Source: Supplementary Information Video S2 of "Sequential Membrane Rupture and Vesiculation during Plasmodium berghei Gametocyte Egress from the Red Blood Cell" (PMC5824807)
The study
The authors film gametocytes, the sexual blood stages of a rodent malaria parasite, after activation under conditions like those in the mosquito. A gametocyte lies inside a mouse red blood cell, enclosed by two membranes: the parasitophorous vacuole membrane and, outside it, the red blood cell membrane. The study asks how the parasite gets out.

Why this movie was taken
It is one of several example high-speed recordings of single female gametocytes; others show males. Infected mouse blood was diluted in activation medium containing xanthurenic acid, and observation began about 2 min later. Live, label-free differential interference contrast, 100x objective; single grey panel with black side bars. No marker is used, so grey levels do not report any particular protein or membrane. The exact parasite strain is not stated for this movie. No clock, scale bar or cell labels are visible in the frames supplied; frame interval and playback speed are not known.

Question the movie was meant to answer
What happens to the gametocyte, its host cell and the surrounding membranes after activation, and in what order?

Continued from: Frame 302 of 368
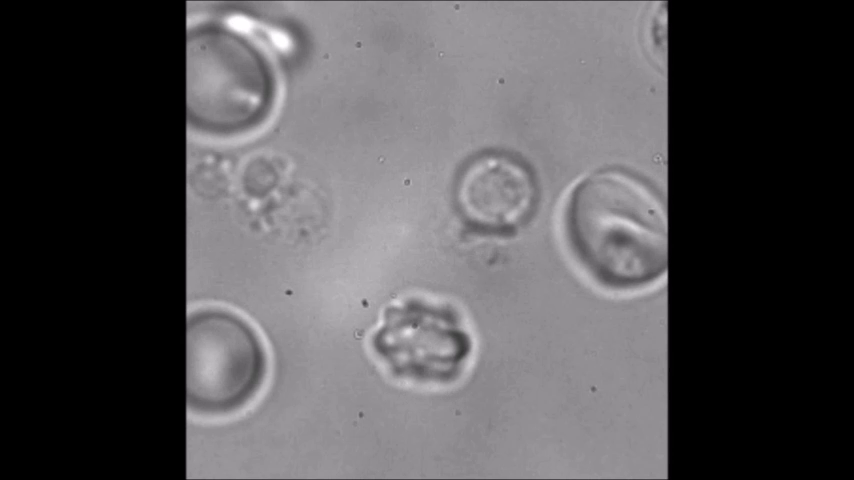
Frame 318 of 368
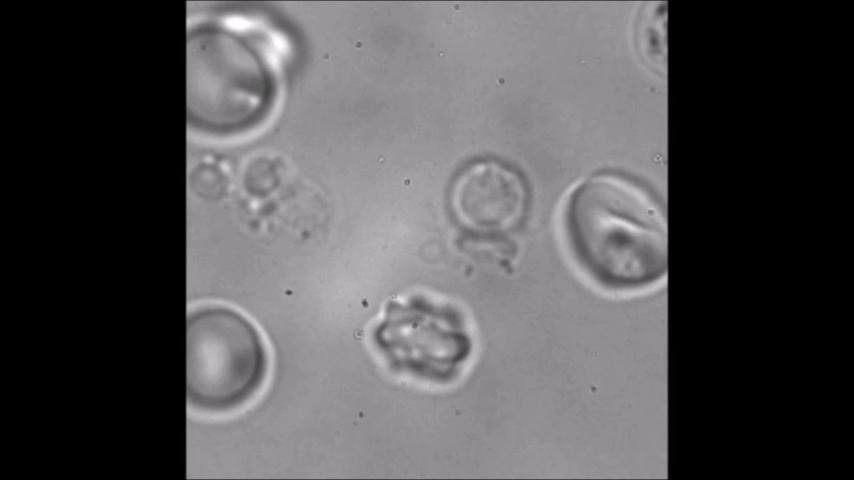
The membranes beside the gametocyte are probably fragmenting into vesicles while the parasite itself stays whole. A faint, closed ring becomes clear beyond one end of the curled body and persists, looking like a pale, thin-walled vesicle. On the other side, the smudged granular material resolves into a pair of dark grains beside the opposite end, and a separate grain appears late and shifts position. Neighbouring red cells change little, so refocusing of the whole field is unlikely, but these small bodies could have drifted into focus, and none visibly pinches off.

The bar opens again into a shallow cup with a pale hollow facing away from the parasite. That supports a tilting, flexible membrane body over the permanent collapse I considered; my last note ruled out break-up too readily.

Ring and grains could come from vacuole or red cell membrane. They stay near the parasite, so loose tethers or ghost remnants are possible, but no host opening is visible. The gametocyte remains spherical and drifts slightly, with no sign of active escape.

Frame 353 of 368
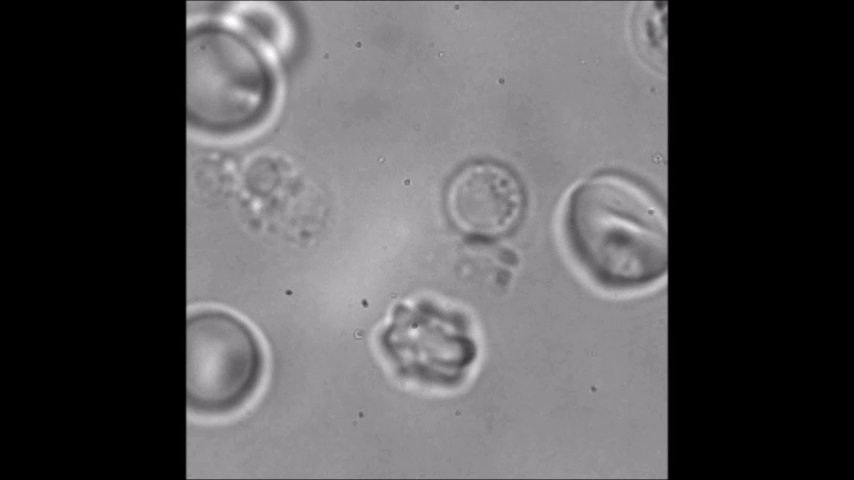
The curled membrane body beside the gametocyte is probably breaking into rounded pieces, while the parasite stays a whole sphere. The cup first shows its pale hollow clearly. Its end nearest the uninfected red cell then swells into a distinct lobe, and the dark grains just beyond it become a second rounded body. The opposite arm fades last, leaving a dark patch against the parasite's base. This stepwise change fits vesiculation of vacuole or red cell membrane, perhaps around trapped host material. Tilting could also carry the missing arm out of focus, and I see no clean pinch-off. The pale ring I called a vesicle fades, so it may only have drifted in depth.

Inside the gametocyte, dark grains gather along the flank toward the uninfected red cell and stay there. They are probably haemozoin or vesicles, made visible by the parasite rotating or by true redistribution. The pieces remain close to the parasite, so they may still be tethered or held in ghost membrane; final escape isn't shown.

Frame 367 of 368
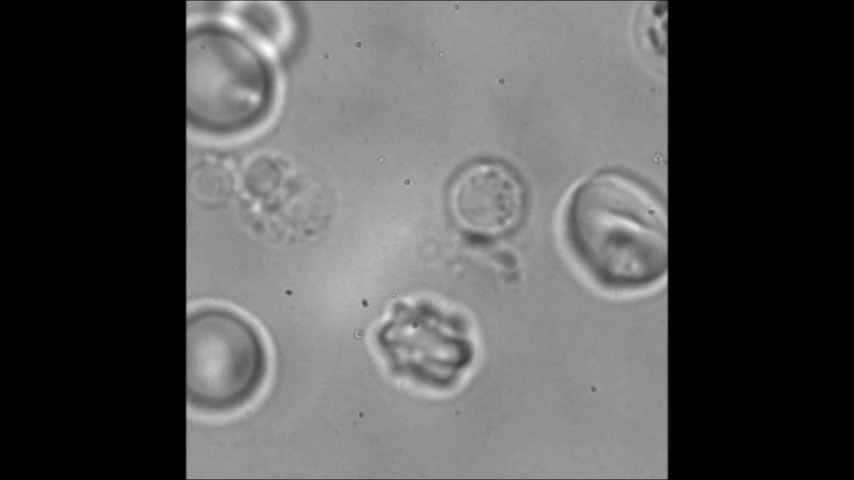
The membrane remnants beside the gametocyte look like a loose, linked set of vesicles and folds, with the parasite still a whole sphere. The second rounded body, beyond the lobe, fades and shrinks while the lobe persists. A thin, pale-edged strand becomes traceable from the lobe back toward small, faint rings on the opposite side. This weakens my reading of clean break-up into separate pieces: a folding, partly vesiculated sheet of vacuole or red cell membrane fits better. The rings probably moved through depth rather than forming now, since neighbouring red cells change little and I see no pinch-off.

The dark patch stays against the parasite's base, and the inner grains keep jostling along the same flank, which favours a lasting asymmetry.

Overall, this movie shows separation of a curled body from the rounding parasite together with probable host ghosting, then the parasite moving out of the space its host occupied, loss of the host outline, and probable vesiculation of the remnants. The opening in the host membrane is never seen, and the membranes' identities remain unproven without markers.

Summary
Activation by xanthurenic acid triggers a gametocyte, through cGMP and calcium signalling, to discharge vesicles that help break its vacuole and red cell membranes, one after the other (known from other work; PMC7349110). Times are frame numbers, because the interval is unknown.

From frame 1 to about 148, the female fills a closed host of constant width with no visible breach; changes in its outline follow focus. From about 148 to 158 a dark band separates along one side of the parasite, and within the same few frames the parasite starts to shift away from it and the host outline starts to fade. By 181 the band is a curled loop, the parasite has rounded up, and the outline has lost more than two-thirds of its original contrast while bystander cells keep the same focus and edge strength. The host has therefore probably lost haemoglobin. By 197 the parasite is a sphere.

The parasite then edges out past the host's original circle, while the curled body reshapes into a cup (223–256) and stays behind. From 270 to 292 the parasite moves faster, until about half of it lies beyond that circle. The faint host arcs stay in place until about 280, then draw inward and disappear by 292, and only then does the cup follow, appearing as a bar at 296. The parasite slides partway back (296–318). From 318 to 367, folds, rings and rounded bodies suggest vesiculation, while the parasite stays whole.

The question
The movie answers partly. The best-supported order is separation of material at the parasite surface together with the start of host leakage (148–181), rounding (by 197), slow displacement and then probable emergence from the host ghost (200–292), collapse of the host outline (280–292), and probable membrane vesiculation (318–367). This fits the vacuole membrane failing before the red cell membrane opens widely. However, the curled body and host fading begin within about ten frames of each other, so the host may become permeable at about the same time as the vacuole fails.

Neither membrane is identified, and no tear, vesicle pinch-off or crossing of the host membrane is seen. The parasite leaving a stationary host outline makes emergence probable, but a thin ghost stretched over its leading side can't be excluded. In the companion recording of Female 1 (Video S1), by contrast, material bursts out at one spot on the host edge while the outline is still strong; nothing like that is seen here.

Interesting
1. The host becomes only about 3–4% wider as it fades (148–181), and about 7–8% wider by 230–250, when it is already a ghost. Its membrane may become leaky before it opens and then relax, rather than bursting osmotically. Confident that there is no large swelling; the small widening is less certain, because the outline is faint. Test with labelled red cell membrane, graded fluorescent dextrans outside, and osmotic protectants.

2. The curled body holds together while turning and changing from loop to cup to bar, and it looks dense for one bare membrane. It could be stacked vacuole membrane or trapped host cytoplasm. Confident that it persists; unsure what it is. Test with a fluorescent vacuole membrane protein, a separate red cell membrane dye and correlative electron microscopy.

3. A cell at the upper right edge shows a strong halo and few grains at frame 1, but a fainter outline and dark grains from about 130. Most of the fading is optical, because the outline is just as weak at frame 98, at similar focus; the grains are new at that focus. It may be another infected cell drifting or turning into view, and ghosting is not shown. Low confidence. Test with wider-field imaging and a gametocyte reporter.

